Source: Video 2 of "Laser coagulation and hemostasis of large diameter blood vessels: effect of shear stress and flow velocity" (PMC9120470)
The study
The authors irradiate blood vessels of the chicken chorio-allantoic membrane (CAM), at about day 8 of gestation, with a 1.07 µm ytterbium fiber laser absorbed by blood. They image the vessels with optical coherence tomography (OCT) and model heat and flow, asking what limits laser treatment of large vessels (500–1000 µm).

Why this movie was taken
To follow one large-diameter vessel in cross-section around laser irradiation. It is a single greyscale panel, apparently an OCT cross-section (B-scan) with depth running vertically. There is no stain or fluorescent marker: brightness reports light scattered back from the tissue and blood. No labels, clock or scale bar are visible in the first and last frames; the frame interval, laser settings, vessel type and moment of irradiation are not stated for this movie. It was identified by file number and supplement list; another listed movie, of an artery/vein pair, is also OCT.

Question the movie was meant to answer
Does the appearance of a large vessel and its contents change around laser irradiation, and if so how, where and when?

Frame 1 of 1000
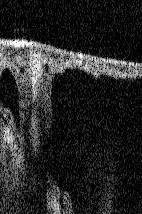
The chick chorio-allantoic membrane is the embryo's breathing organ: a thin sheet of chorionic epithelium with its capillary bed, vascular mesoderm and allantoic epithelium, fed and drained by large vessels carrying blood pumped by the embryonic heart. Here the membrane forms the scattering band at the surface, and the echo-poor spaces beneath are probably allantoic fluid, which holds few scatterers. Between them the tissue thickens and extends downward, most likely where the large vessel lies in the mesoderm and bulges toward the cavity.

Blood scatters strongly because it is packed with red cells, which in birds are nucleated ellipsoids. The vessel region has a bright core with dimmer flanks, which could reflect flow aligning these cells, since shear-dependent orientation patterns are known from OCT of flowing blood; a still frame cannot prove flow. The signal fades with depth, so part of the long column is probably multiply scattered light rather than vessel, and the lower wall is not resolved. The deeper scattering structures are unidentified.

The laser will test whether haemoglobin and water can heat this blood enough to coagulate it or constrict the wall while flow carries heat away. I see no obvious clot, collapse or rupture, so I take this as a provisional baseline.

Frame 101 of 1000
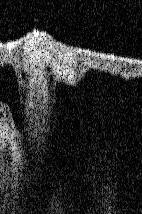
The blood has changed its scattering pattern as the tissue begins to slide through the imaging plane. Until about frame 82 the membrane, the vessel walls and the deep tissue repeat their fine scattering from frame to frame, but the blood between the walls renews its own. Moving scatterers do this (PMC6042878), so red cells were moving at baseline, which supports the core as a flow pattern. Unexposed CAM vessels characteristically show a figure-eight of scattering in OCT (PMC7061233).

From about frame 85 the fine pattern changes everywhere, even far from the vessel and at depth, so the disturbance is not confined to the vessel. Between frames 91 and 93 the bright core, about a quarter of the column's width, spreads to more than half of it. By frame 101 the membrane has risen into a mound over the vessel, and a lump hangs beside it; its density is partly a one-frame brightening. Deep structures have faded.

A laser pulse that damaged red cells and pulled the membrane could explain this, but so could a plane sliding onto a branch or fold. Coagulation and closure are not shown.

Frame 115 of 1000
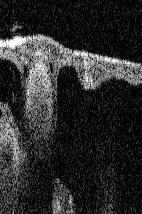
The membrane is loosening from its mounded shape, and the blood-filled vessel persists beneath it. Between frames 101 and 115 the mound lowers, smooths and dims, while an echo-poor space, probably allantoic fluid, opens between the vessel and the neighbouring lump, which shifts sideways. Heat-denatured protein would not readily lose its scattering, so a coagulum in the mound or lump is unlikely. Elastic recoil after heating or drainage of swelling could contribute. However, the gradual reshaping together with the return of a deep structure also fits the image plane sliding along the tissue, with the lump perhaps a side branch or fold leaving the main vessel.

The blood now forms a better-defined, round-topped column between dim flanks, beneath a less scattering cap that is probably vessel wall and mesoderm. Less scattering overhead would let more light reach the blood. The column remains broad, with no clear return of its earlier narrow core; whether blood still flows is unresolved, and closure is not shown.

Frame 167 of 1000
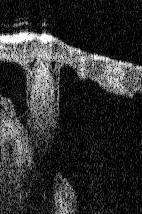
The large vessel stays open-looking and blood-filled, with no sign of constriction: its column keeps nearly the same width and depth while the neighbouring membrane changes its profile. Over this interval the lump beside it widens steadily away from the vessel, then resolves into a small nub and a thicker mass. Narrow strongly scattering bands within it spread apart and alter, as small blood-filled branches might if cut at successive positions. Swelling could thicken mesoderm, but it would not readily shift the thickened region sideways so smoothly. I therefore favour an imaging plane moving along a branching, folded membrane.

Within the vessel, the blood's scattering core tapers to a peak between echo-poor shoulders, and a thin edge, probably wall, becomes clearer on one flank. This edge partly repeats its fine pattern from frame to frame, whereas the brighter blood beside it hardly does, so red cells are probably still moving and the column is not a set clot. The pattern gives neither the speed nor the direction of that movement, and vessel geometry may shape the core.

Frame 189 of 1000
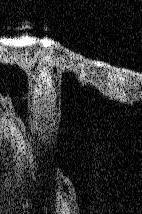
The large vessel remains filled and unconstricted: its blood column keeps almost the same width, a strongly scattering core and dimmer flanks. The neighbouring nub and thick mass also hold their shape. Even so, the fine scattering inside the mass changes between frames about as fast as before, so the tissue is probably still moving relative to the image plane, perhaps through a stretch of uniform shape. The vessel walls repeat their fine pattern better than the blood does, so its red cells are probably still moving; this favours shear-ordered cells for the core, though vessel geometry could also preserve it.

The membrane and vessel sink slightly together, mostly late in the interval, while the deepest structure gradually rises toward them and opens an echo-poor interior. Simple vertical drift of the whole sample cannot explain opposite movements. The allantoic fluid probably lets the membrane and deeper embryonic tissues move independently, perhaps through embryo or amnion motility, although a small plane shift through sloping tissue remains possible. I see no coagulation, collapse or other clear laser effect.

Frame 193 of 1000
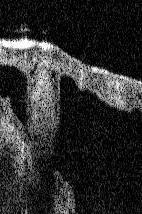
The membrane is tilting as a flexible sheet while the large vessel stays filled and unconstricted. Over these four frames the membrane over the vessel sinks a little, but the thick mass beside it drops about twice as far, so the sheet slopes more steeply away from the vessel. The mass and its nub keep about the same thickness as they descend, which argues against swelling or heat shrinkage. A shift in support from the allantoic fluid, or embryo or amnion movement, could bend the sheet this way, as could a small plane shift through sloping tissue.

The deep structures now sink slightly with the membrane instead of rising toward it, so the independent movement I inferred at frame 189 is not sustained. One loses its clear echo-poor interior, probably because it is cut differently.

The blood column keeps nearly the same width between dimmer shoulders. Its core is more diffuse, but that is close to the flicker between frames and does not show altered flow or coagulation.

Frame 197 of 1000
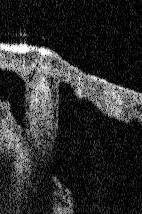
The membrane keeps sinking and steepening while the large vessel stays filled and unconstricted. The vessel and the deep structures now drop by roughly similar amounts, so part of this motion is probably shared by the whole sample. The thick mass and the sheet beyond it fall up to twice as far, so the sheet also tilts or bends. The descent is continuous, about as large in the first half of the interval as in the second, and slightly faster than before. A smooth acceleration would fit embryo or amnion movement lowering the flexible sheet, a shift of the fluid beneath it, or a moving sample; the frames cannot separate these. The mass and its nub keep their thickness, which still argues against swelling or collagen shrinkage.

The blood column keeps nearly its earlier width, and a thin edge, probably wall, now stands out farther down one flank, separated from the core by a dim strip. That strip could be shear-ordered or sparser red cells near the wall, but a slight change in beam angle or plane would also reveal it. I see no coagulation or closure.

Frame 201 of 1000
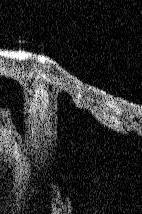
The membrane is still being lowered and tilted as a flexible sheet, and the large vessel stays filled and unconstricted. The descent continues without a pause and is still speeding up. The vessel and deep structures sink by similar amounts, while the drop grows through the nub to the thick mass and is about twice as large at the far sheet, so a tilt is added to motion shared by the whole sample. The sheet beyond the vessel leads the movement, as if its support from below were withdrawn first; embryo or amnion movement could do this, but sample or scan motion is equally possible. The mass keeps about the same thickness, so swelling or shrinkage is not needed.

The deep structure now splits into two prongs around an echo-poor gap, which suggests that the plane is cutting it differently as well.

The blood column keeps its width and dim pockets beside its apex. The thin edge and dim strip along one flank have blurred, so the strip I noted at frame 197 is weak evidence for a persistent layer of ordered or sparser red cells. I see no coagulation or closure.

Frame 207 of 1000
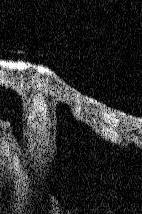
The membrane, vessel and deeper tissues now sink largely as one unit. The tissue over the vessel, the thick mass and the deep structures drop by similar amounts, so the differential tilt seen earlier has become a minor part of the motion. Local laser injury or active membrane bending would not easily carry all of them down together; movement of the whole egg or sample, or a change in OCT depth position, explains it better. The vessel sinks at a nearly constant rate, its fastest so far, while the sheet beyond it is already slowing. The earlier lead of that sheet still needs some bending as well, so embryo or amnion movement beneath a flexible membrane remains possible. A heartbeat should rebound rather than keep sinking.

The vessel stays filled and unconstricted. Its strongly scattering core keeps dim pockets beside its apex, and the dim strip and thin edge on one flank partly return, so their earlier blurring may have been flicker. Two scattering patches in the mass sharpen, possibly small branches, but I see no coagulation or closure.

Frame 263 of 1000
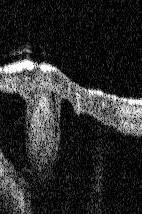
The membrane is returning from its descent, so this looks like a reversible excursion of flexible tissue rather than laser injury. It sinks a little further over the vessel by about frame 216, then rises gradually, and the sheet beyond the vessel climbs about twice as far, undoing much of the tilt. Within the thick mass, the strongly scattering patch first shifts toward the vessel, then away, and the nub reappears. Coagulated tissue would not readily recover its shape.

The deep tissue does not return with it: one structure leaves the view and the other keeps receding downward. The whole-unit motion of frame 207 has therefore ended, and membrane and embryo-side tissue separate across the fluid. In chick embryos at about this age, amnion smooth muscle contracts rhythmically and rocks the embryo, so such motility is plausible, though a plane moving over folded tissue remains possible.

The vessel keeps its width and strongly scattering core. Its wall-like edge and inner dim strip are again clear on one flank and hold their fine pattern better than the blood, whose red cells are probably still moving. I see no constriction or closure.

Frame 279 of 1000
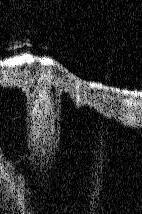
The membrane keeps recovering from its descent, and the large vessel rides up with it, filled and unconstricted. The rise is gradual. The nub and thick mass climb slightly farther than the tissue over the vessel, so the sheet loses a little more of its tilt. Both keep their shape, which fits flexible tissue being lifted rather than swelling or heat shrinkage.

The deep structure nearest the vessel does not follow; its sloping edge recedes slightly as the membrane rises. A shift of the whole sample or of OCT depth cannot explain that alone. Fluid between the layers probably lets them move separately, perhaps as the embryo or amnion moves, though a plane drifting along sloping tissue could produce the same divergence.

The blood column keeps its width, bright core and dim pocket beside the apex, and the flank edge with its inner dim strip persists. The wall on both flanks repeats its fine scattering between frames while the blood renews its own, so red cells are still moving between stable walls; their speed and direction are not measured. I see no coagulation or closure.

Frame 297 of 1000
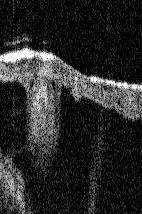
The membrane is still recovering, lifting the large vessel with it in a smooth, gradual rise that leaves the vessel filled and unconstricted. The nub and thick mass climb only slightly farther than the tissue over the vessel, so the remaining tilt eases very little. They keep their shape, which fits passive lifting rather than heat shrinkage.

The deep structures again stay almost in place as the membrane rises, so a shift of the whole sample or OCT depth alone becomes less likely. Fluid probably still separates the layers mechanically, with embryo or amnion movement a possible driver, although plane drift remains possible.

The strongly scattering patch in the mass and the narrow line in the nub fade unevenly, while thickness barely changes. A small branch turning or leaving the plane could do this; coagulation would tend to strengthen scattering.

The blood column keeps its width and dim pockets beside the apex. Its flank edge is less distinct, within frame-to-frame flicker, but still holds its fine pattern while the blood renews its own, so red cells are probably still moving. I see no closure.

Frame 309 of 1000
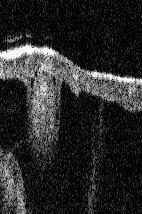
The membrane is still recovering its earlier position, and its tilt is easing a little: the thick mass rises only slightly farther than the vessel, and the sheet beyond it up to half as far again, at a gradual pace. The mass and nub keep nearly the same thickness, so passive lifting and bending remain a better explanation than heat shrinkage or draining swelling.

Below the membrane, a faint deep strand narrows and becomes traceable almost up to the membrane's underside. It may be a thin fold of allantoic or amniotic membrane turning edge-on to the plane, perhaps a tether, though attachment is not resolved. The other deep structure's sloping edge recedes, which again suggests layers moving separately or a drifting plane.

The nub's scattering line and the patch in the mass reappear within a few frames, so the fading I noted at frame 297 was probably flicker, not a branch leaving the plane.

The vessel stays filled and equally wide, with dim slits still flanking its apex. Its blood still renews its fine pattern faster than the clearer wall, so red cells are probably moving. I see no coagulation or closure.

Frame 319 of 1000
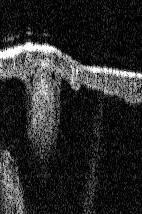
The membrane beyond the vessel is still regaining its earlier height, so the sheet is levelling out while the large vessel stays filled and unconstricted. The thick mass rises about one and a half times as far as the tissue over the vessel and the sheet beyond it nearly twice as far, gradually and with little change in thickness; the nub gains only slightly on the vessel. Passive unbending, as fluid support or embryo position changes, explains this better than heat shrinkage.

The deep strand grows fainter and more diffuse, and its link to the membrane's underside becomes hard to trace. The membrane shows no dimple above it as it rises, so the tether I suggested at frame 309 gains no support; a thin fold turning oblique to the plane is likelier. The other deep structure narrows without rising, consistent with separately moving layers or plane drift.

Two fine lines flank a dim strip in the nub, possibly a small branch, but only in the latest frame. The blood column keeps its width, and changes in its apex pockets are within flicker. Coagulation and closure are not seen; this interval alone is too short to test flow well.

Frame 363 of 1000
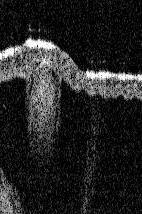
The membrane is remodelling its profile around a large vessel that stays filled and equally wide. The tissue over the vessel rises slightly while the sheet just beyond it sinks, so the vessel stands out on a steeper shoulder. Farther out, the upper surface barely moves but the underside rises, thinning the thick mass into a flatter sheet, and the nub blends into the slope. Passive unbending, which I favoured at frame 319, cannot explain this thinning alone. A plane drifting off a thicker fold or branch fits best, since the deep structure beside the vessel also recedes gradually; stretching or drainage of mesoderm is possible. Heat shrinkage seems less likely, as no strongly scattering scar appears.

Thin edges, probably wall, with dim inner strips now border the blood core on both flanks. These edges partly repeat their fine scattering from frame to frame, while the brighter blood between them changes almost completely, as moving red cells do (PMC6042878). The paired pattern therefore outlines a lumen in which blood is still moving, with a shear-ordered or cell-poor margin, though beam angle could contribute. I see no coagulation or closure.

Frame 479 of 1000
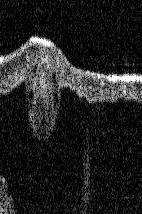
The large vessel still carries moving blood while its outline shortens. Its walls keep their fine scattering between frames, but the blood between them renews its own throughout the interval. At about frames 441–461 a narrow, strongly scattering core stands out again, first near one wall and then shifting to mid-lumen, before growing diffuse. Red cells ordered by a displaced stream could make this, as could a plane crossing a bend or junction; a set clot would not.

From crest to tip the column shortens by about an eighth, mostly after frame 431; its part below the membrane loses about a third, because the sheets beside it also sink and thicken. It ends in a rounded tip where the flank edges converge, so the lower wall may be coming into view, although weaker signal at depth could also trim the column. The upper column keeps nearly its width, whereas laser constriction would more likely narrow the vessel all round. A plane drifting to a shallower or less oblique cut fits better; falling blood pressure or partial flattening is possible.

Dim strips still border the core. I see no clot or closure.

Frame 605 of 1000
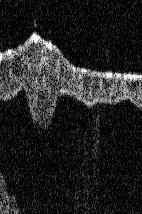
The blood in the large vessel begins to come to rest as it loses its core-and-margin pattern. Until about frame 500 nearly all of it still renews its fine scattering between frames. From about frame 520 blood under the roof and along both flanks increasingly repeats it, while the centre still changes. The nearby membrane does not steady over the same frames, so calmer tissue alone cannot explain this. Slowing that spreads inward from the wall would suit stagnation or clotting, although a plane sliding onto an already stagnant stretch is possible.

The dim strip on one flank is still clear near frame 500, shrinks to a pocket by about frame 542 and is gone by frame 563, so the blood now scatters almost evenly. Flow-ordered red cells would lose such a pattern as flow slowed.

The blood-filled projection below the membrane shortens by about another quarter and tapers more, partly because the undersides of the sheets beside it sink as they thicken. Mesodermal swelling, perhaps from leaked fluid, becomes plausible, although the fading, displaced deep strand still allows drift. Full closure is not shown.

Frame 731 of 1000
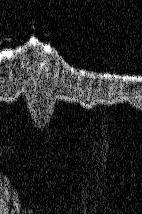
Most of the blood in the large vessel has stopped moving. The flanks and roof of the blood column now repeat their fine scattering from frame to frame as strongly as solid tissue, a change that is steepest around frame 620 and continues to about frame 700. Only a narrow central strand keeps renewing, either residual flow or light scattered through moving blood above it. The surrounding membrane does not steady in step, so this is a change in the blood, or in the stretch of vessel being cut. In CAM vessels a uniform lumen without flow signal marks coagulated blood (PMC7061233), so a wall-lining clot is likely, though stagnant blood without clotting would look similar.

The tissue beside the vessel keeps thickening, but more slowly. By about frame 668 the underside flanking the column has sunk farther than the surface above and filled much of the notch there, after which it nearly holds. Fluid leaking into nearby mesoderm would suit this, though no leak is seen, and the deep strand's steady shift keeps plane drift possible. The projection looks about a fifth shorter, yet its tip stays at nearly the same depth, because tissue covers its base. The dim margins do not return.

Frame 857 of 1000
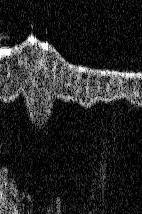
The tissue around the large vessel has stopped thickening and is holding its altered shape. The crest, the blood-filled projection and the neighbouring sheet rise slightly together, mostly between frames 752 and 815, while the sheet's thickness and the vessel's exposed length barely change. If fluid did swell the mesoderm, its entry has probably come into balance with tissue stiffness and drainage, but a drifting plane that came to rest would look the same.

The deep tissue beside the vessel rises about three times as far, and a second small structure appears at depth. The faint strand loses its upper part. This suggests separately moving layers, perhaps shifted by the embryo or amnion, or continued slight plane drift.

The blood still scatters evenly, without dim margins or a narrow core, and its flanks and roof hold their fine pattern between frames even better than before. Most of it is therefore static, as clotted or stagnant blood would be; a narrow central strand still changes, so residual flow there is possible. The sheet's vertical streaks are too evenly spaced to read confidently as branches. I see no rupture or further constriction, and complete closure is not shown.

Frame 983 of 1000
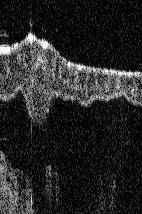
The large vessel and its surrounding tissue hold their altered state while the embryo's deeper tissues move up toward them. The crest, vessel tip and membrane underside rise only slightly together, but the deep tissue climbs several times farther and the small paired structure farther still, fastest after about frame 941. The fluid gap therefore narrows unevenly, which whole-sample motion cannot explain. Embryo or amnion movement is a likely driver, without the rebound expected of a heartbeat. The membrane keeps the same bumps on its underside, so plane drift now looks less likely as the cause than I allowed at frame 857.

The blood still scatters evenly without dim margins, and the vessel's exposed length is unchanged. Its flanks and roof hold their fine pattern from frame to frame, so most of the blood stays static even as deep tissue moves; a clot or lasting stagnation fits. The central strand changes less than before but has not fully steadied, so a residual channel remains possible. The thin line beneath the vessel continues the axis of the crest's strong reflection, so it is no evidence of a leak. Complete closure remains unproven.

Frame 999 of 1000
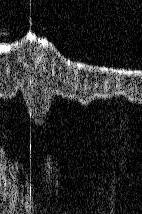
The large vessel ends the movie filled, unruptured and in its altered state, while the deeper tissue keeps rising toward it. The small paired structure climbs several times farther than the crest, and the larger deep tissue less, so the fluid gap still closes unevenly. Embryo or amnion movement remains a likely driver. The membrane rises only slightly with its underside bumps intact, and the vessel tip barely moves, so swelling is not progressing.

The line through the crest now runs the full depth, above the tissue as well as below, confirming a saturating surface reflection rather than a leak or ablation track.

The blood still scatters evenly without dim margins, and most of it stays static. Over the movie, blood moved freely between still walls at first, lost its narrow core within a few frames near frame 92, kept moving until about frame 500, and came to rest from the walls and roof inward by about frame 700 as the neighbouring membrane thickened. A clot or stagnation with local oedema explains this best, but no frame marks the laser, and a plane sliding into a treated stretch could set the timing. A central strand never fully steadied, so complete closure was not shown.

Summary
The chorio-allantoic membrane is a flexible respiratory sheet whose large vessels carry blood driven by the embryonic heart. In this OCT section, blood and membrane scatter light; the echo-poor space beneath is probably allantoic fluid, which lets membrane and deeper tissues move separately. At first the walls and membrane repeat their fine scattering between frames while the blood renews its own, so red cells are moving around a narrow bright core. From about frame 85 the whole field shifts; the core broadens at frames 91–93 and the membrane mounds, then relaxes by frame 115. The sheet sinks and tilts smoothly around frames 189–216, then recovers until about frame 319, with blood still moving. After frame 431 the column shortens and tapers. From about frame 520 the blood comes to rest from the walls and roof inward, and by about frame 700 most is static, except a narrow central strand. The dim margins vanish by frame 563, and neighbouring tissue thickens until about frame 668. No rupture is seen; deep tissues rise late.

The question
Largely yes. The vessel's contents change from moving blood with a core and dim margins to an even, mostly static filling. An early change loses the narrow core (frames 91–93) across the whole lumen, but blood keeps moving afterward and a narrow core briefly returns (441–461). The lasting change runs from about frame 500 to 700, beginning at the roof and flanks. Frames 1, 93, 445 and 731 show the sequence best. The authors' list calls this movie vessel coagulation, and in other CAM work a uniform lumen without flow marks a sealed vessel (PMC7061233), so clotting is likely. The frames do not mark the laser, the tissue slid relative to the imaging plane, and clot cannot be told from stagnant blood. Complete closure is not shown.

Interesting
1. Blood stops from the wall inward over many frames, long after the early disturbance. A wall-lining clot that narrows the stream would do this, as would sliding onto a stagnant stretch. Confidence is moderate for arrest of most blood, low for its cause. Doppler or speckle-variance OCT at a fixed plane with the laser pulse recorded, then histology, would test it.

2. Tissue beside the vessel thickens as the blood stops, then plateaus at about frame 668. This may be fluid leaking into mesoderm until stiffness and drainage balance it. Confidence is low, because drift onto thicker tissue looks similar. Volumetric OCT with unirradiated controls, a circulating fluorescent dextran and histology would test it.

3. Deep tissues move independently of the membrane, both as it recovers after frame 216 and in the late rise from about frame 857. Embryo or amnion motility could shift them through the fluid. Confidence is moderate for separate movement, low for its cause. Wider volumetric imaging with simultaneous video of the embryo, before and after inhibiting amnion smooth muscle, would test it.

